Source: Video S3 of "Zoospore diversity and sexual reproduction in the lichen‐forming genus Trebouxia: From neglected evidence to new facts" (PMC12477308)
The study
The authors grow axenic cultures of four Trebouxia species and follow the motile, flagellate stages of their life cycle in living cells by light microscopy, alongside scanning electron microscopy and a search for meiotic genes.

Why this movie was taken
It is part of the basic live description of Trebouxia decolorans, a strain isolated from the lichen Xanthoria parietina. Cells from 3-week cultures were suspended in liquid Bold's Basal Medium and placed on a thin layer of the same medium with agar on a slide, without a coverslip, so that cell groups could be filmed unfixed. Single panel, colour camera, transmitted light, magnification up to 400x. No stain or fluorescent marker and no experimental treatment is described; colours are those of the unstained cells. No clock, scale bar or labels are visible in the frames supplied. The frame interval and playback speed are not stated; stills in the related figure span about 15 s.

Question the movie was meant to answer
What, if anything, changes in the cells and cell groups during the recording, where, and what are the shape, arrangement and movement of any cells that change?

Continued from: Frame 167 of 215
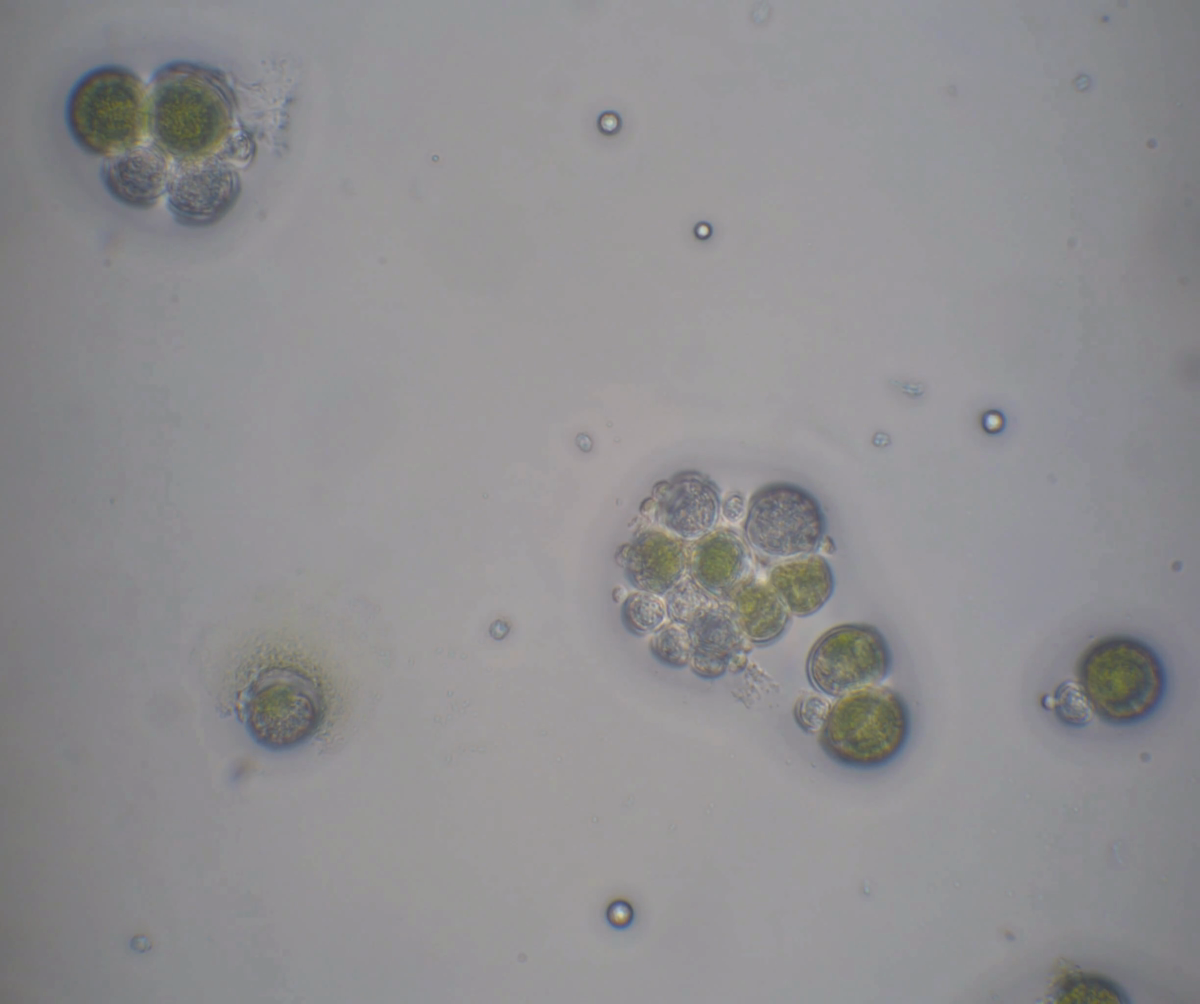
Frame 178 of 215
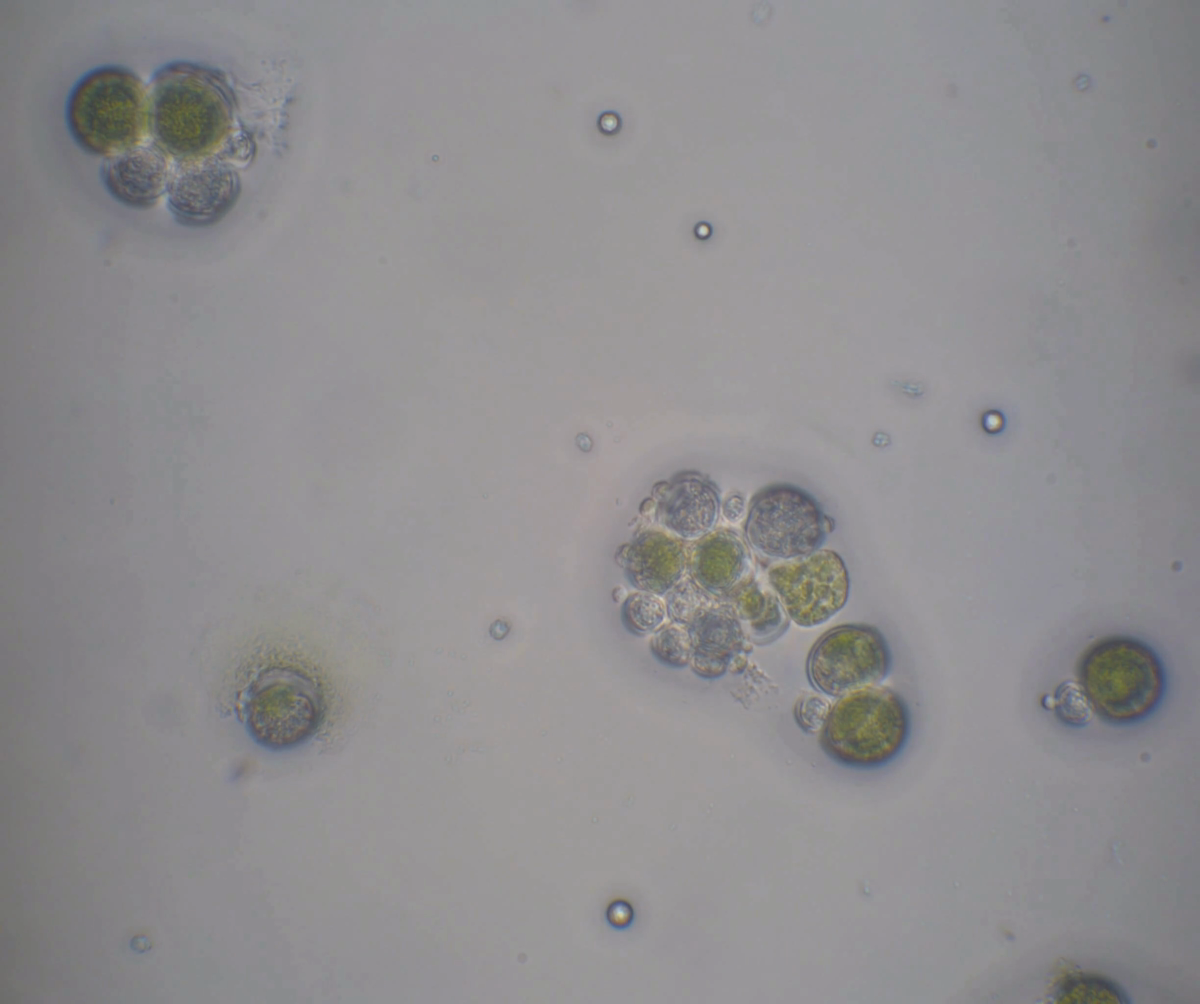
The sporangium is now emptying fast into the sac. The sac's growth accelerates through the interval, and by frame 178 its outline is about as large as the whole closed cell was, although some green contents are still in the mother wall. The mother wall is left as a pale, nearly clear shell on its free side, its outer edge hardly moving over this interval. It therefore still has some stiffness, and the wall recoil I suggested at frame 167 is probably not driving this phase. A swelling matrix taking up water fits better, because the sac has outgrown the volume it seems to have received and its green lumps are spreading apart, though a flattened sac could look larger than it is.

Those lumps are now separated by paler gaps, as expected if packed daughters are loosening, although a burst, vacuolated protoplast could look similar. A rounded green body and a smaller green patch remain in or over the mother wall. They may be late daughters, or the rounder one an overlapping cell.

The sac's smooth edge still holds. As the sac expands into the open medium, the small body slides rapidly along the flank of the colourless cell, which itself has returned to its starting place and is not being pushed away. No flagella are resolved and nothing swims free.

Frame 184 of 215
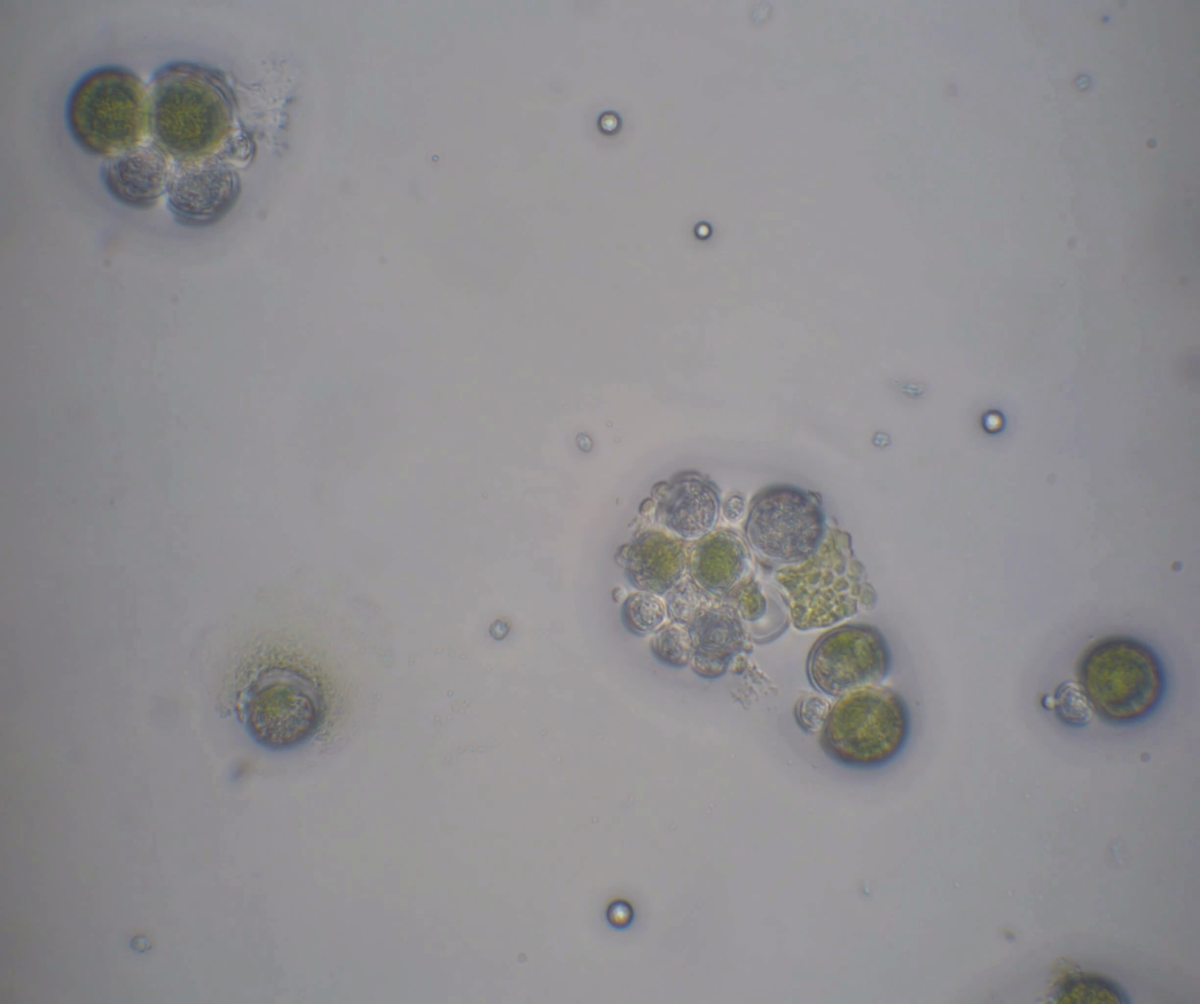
The sporangium is now releasing its daughters: the sac gives way on its outer side and separate small cells spill from it. This settles the main doubt in earlier notes, since a burst, undivided protoplast would not yield many similar-sized green bodies with their own borders. The sac keeps a smooth edge until about frame 180, becomes angular and scalloped over frames 181-182, then opens rapidly by frame 184, with rounded to oval cells bulging outward and at least one almost detached. The envelope has probably stretched, thinned and torn locally, because the side facing the green neighbour still has a smooth, straight edge.

The daughters look polygonal where packed and rounder at the margin, so they deform easily, as naked zoospores or gametes would. No flagella are resolved, and swelling alone could still be spreading them. The mother wall is left as a clear shell that keeps its shape; the smaller green patch has gone, while the rounder body stays put, probably an overlapping cell or a retained remnant.

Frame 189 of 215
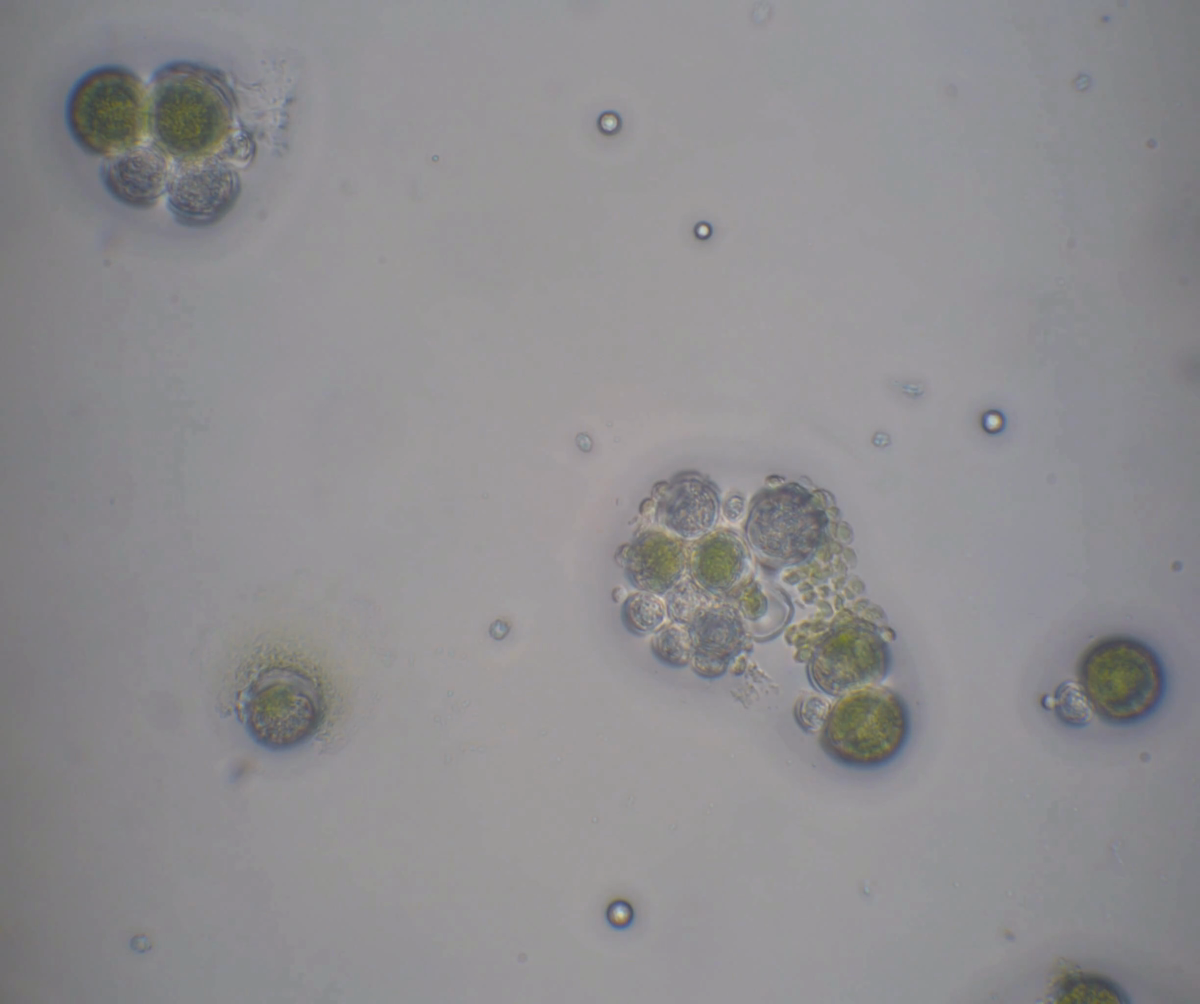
The daughters are now dispersing as individual cells, and the envelope no longer holds them. The smooth edge that faced the green neighbour at frame 184 breaks up over frames 185-187, and by frame 188 the compact mass has split into loose streams. One stream follows the outer flank of the colourless cell and the other spreads around and over the green neighbour, so daughters move in several directions within a few frames. Dozens of similar-sized, pale green cells are now separately outlined, mostly oval, with some tapered. Having lost their packed, polygonal shapes, they are probably naked and flexible, as zoospores or gametes would be.

They stay close to the group and do not scatter, perhaps held by residual mucilage or by the thin liquid film around the cells. Flagellar movement would fit this spreading, but film flow or swelling matrix could also carry them, and no flagella are resolved. The emptied mother wall remains a clear, curved shell, and the rounder green body beside it stays behind.

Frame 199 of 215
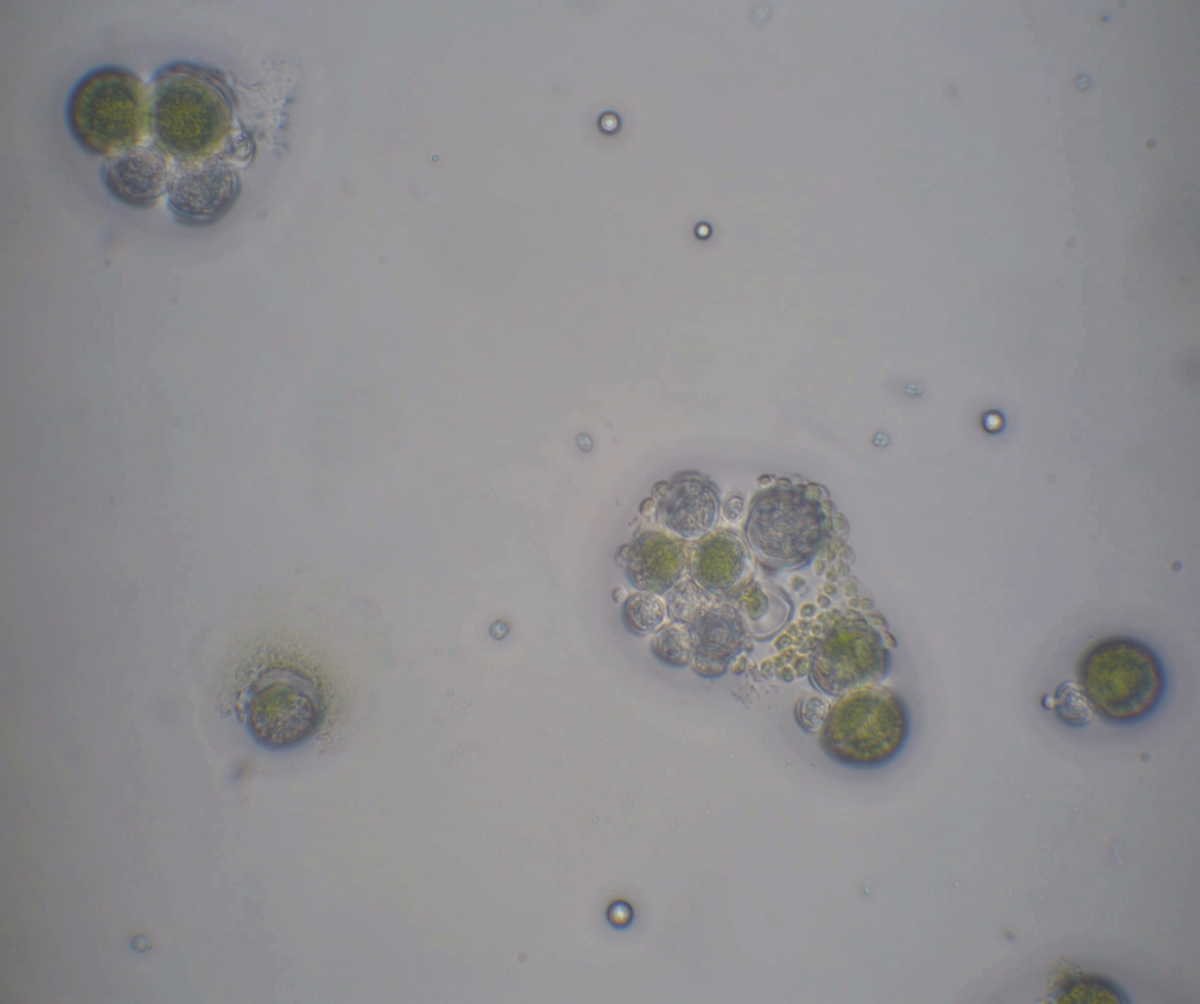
The daughters continue to separate and spread through the liquid around the group, as several loose streams that slow down as they go. Some have travelled into the gap between the emptied mother wall and the green neighbour, reaching the granular debris there by about frame 194. Others thin out beside the colourless cell, leaving clear spaces and a lone daughter near the breach. Those with room look rounder than the oval, tapered cells of frame 189, as naked cells relieved of crowding might, though an end-on view could also make them look round.

Close neighbours mostly travel together and keep their heading from frame to frame, while groups on different sides of the burst sac move apart. This is the pattern of a diverging flow or a swelling, spreading matrix carrying the cells, and it shows none of the independent turning expected of free swimmers. Weak flagellar beating could still be hidden within it, and no flagella are resolved. The mother wall and the rounder green body stay put. No daughter reaches the open field. They remain within the group's halo, probably the edge of its thin liquid film on agar, so surface tension may confine them as well as, or instead of, mucilage. No pairing or fusion is discernible, so zoospore or gamete remains undecided.

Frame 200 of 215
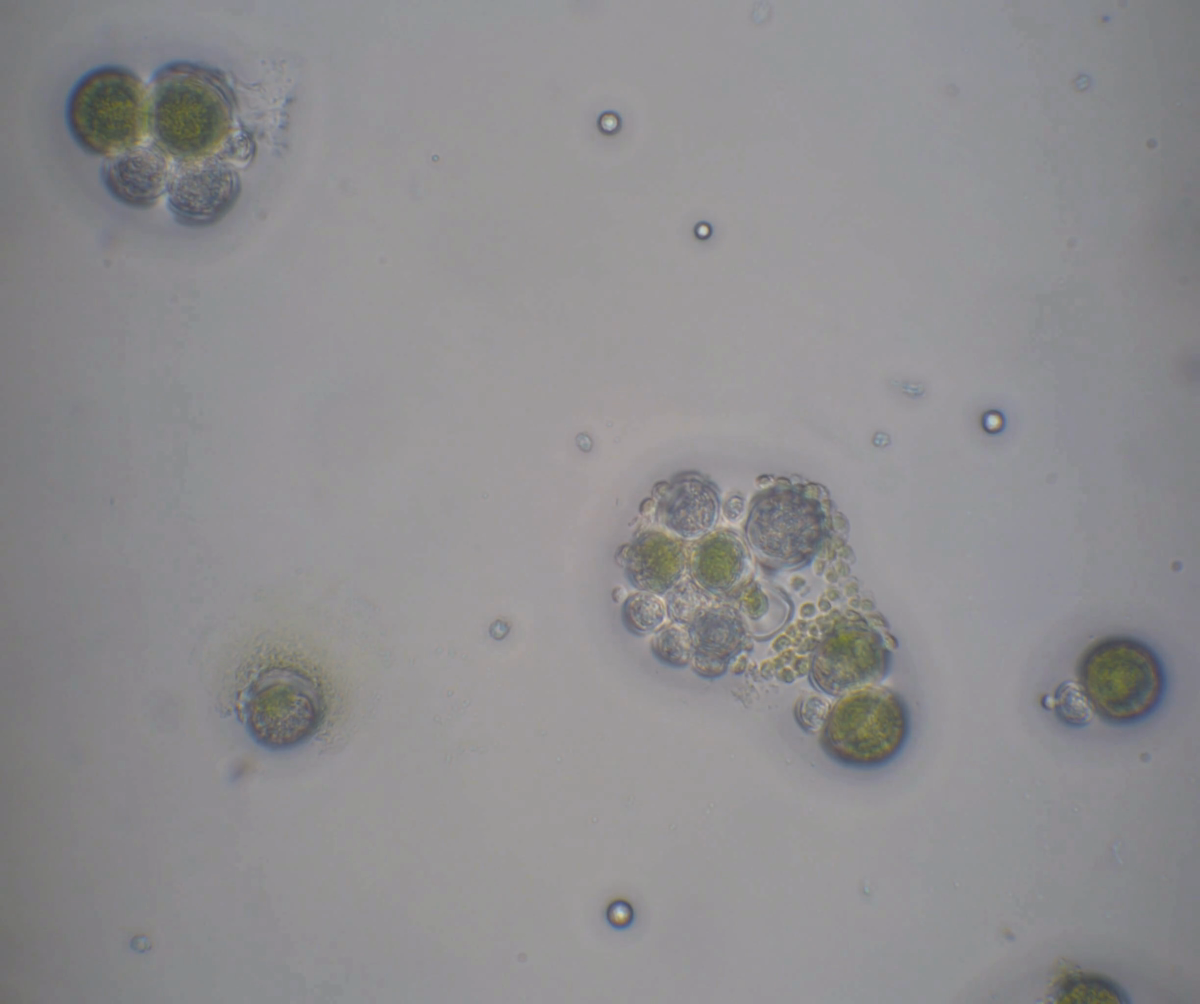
The daughters are still moving within the group's liquid halo, and even this single frame step shows it. Two daughters in the space between the colourless cell and the green neighbour shift by about a third to nearly half of their own diameter toward that neighbour, and several in the cluster between it and the emptied mother wall shift by a smaller amount toward the granular debris. The lone daughter near the breach, those beside the debris and most of those along the colourless cell's flank barely move.

The moving daughters go with their close neighbours, and each group carries on in the direction it already had. Such movement suits cells drawn along by local flow in the film, or by relaxing mucilage, at least as well as flagellar swimming, and no flagella are resolved. The stationary daughters may be stuck, crowded or outside the moving liquid.

The mother wall and the rounder green body stay fixed, no daughter enters the open field, and no pairing is discernible.

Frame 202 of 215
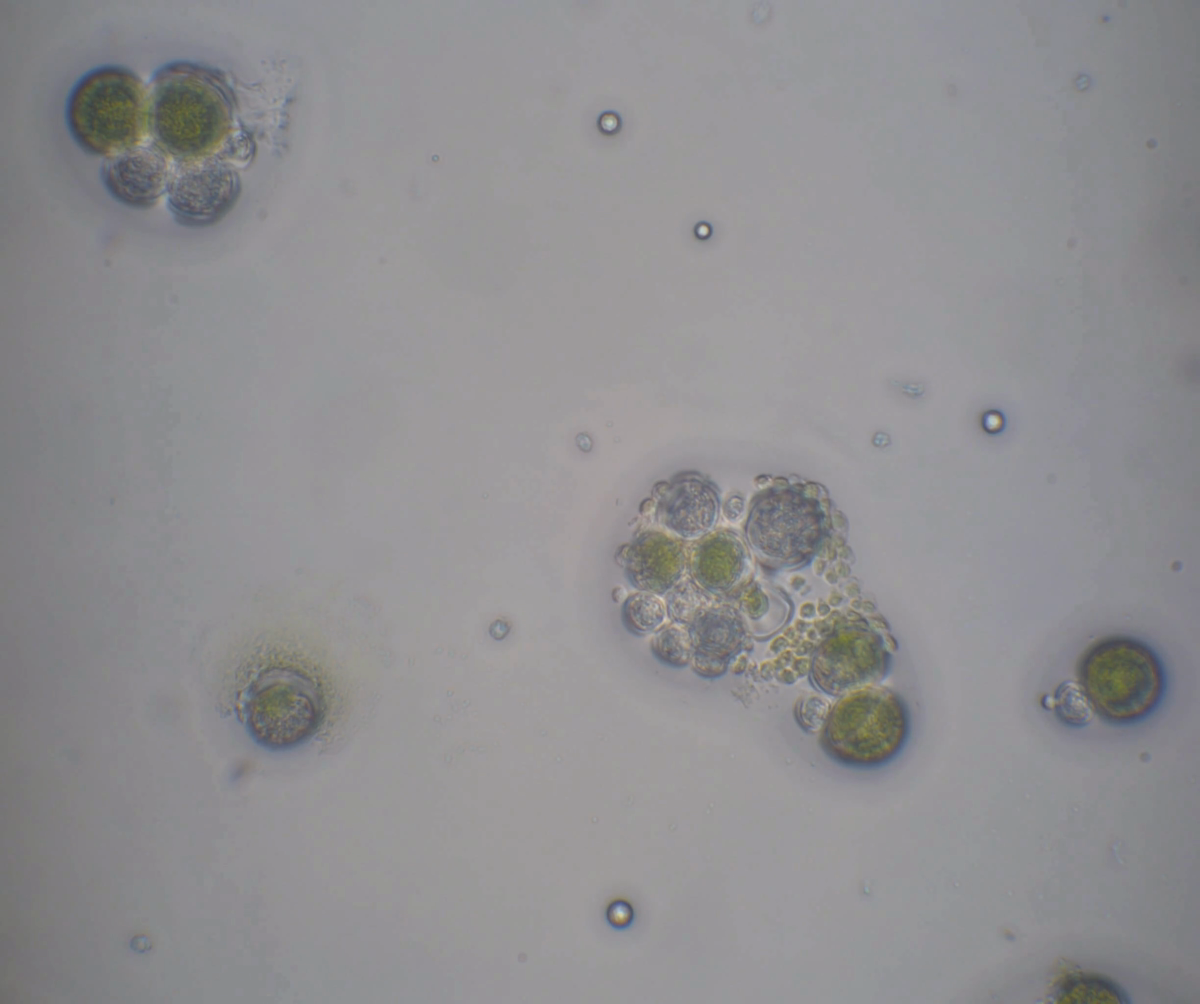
The daughters are still rearranging slowly inside the liquid halo, and the spread has lost most of the speed seen when the sac broke. Two daughters between the colourless cell and the green neighbour continue toward that neighbour by a fraction of a diameter. Several in the cluster beside the emptied mother wall shift the other way, toward the granular debris. The lone daughter near the breach and those closest to the debris stay put.

The paths diverge between groups, but within a group neighbours move alike, and the steps are short, smooth and in the same direction as before. Freely swimming zoospores of other green algae usually cover many body lengths per second and turn often. Passive drift as the released matrix spreads and relaxes in the film is therefore the simpler explanation here. The daughters could still carry flagella that are hindered by mucilage or not yet beating vigorously. No flagella or cell pairs are resolved, and no daughter leaves the halo.

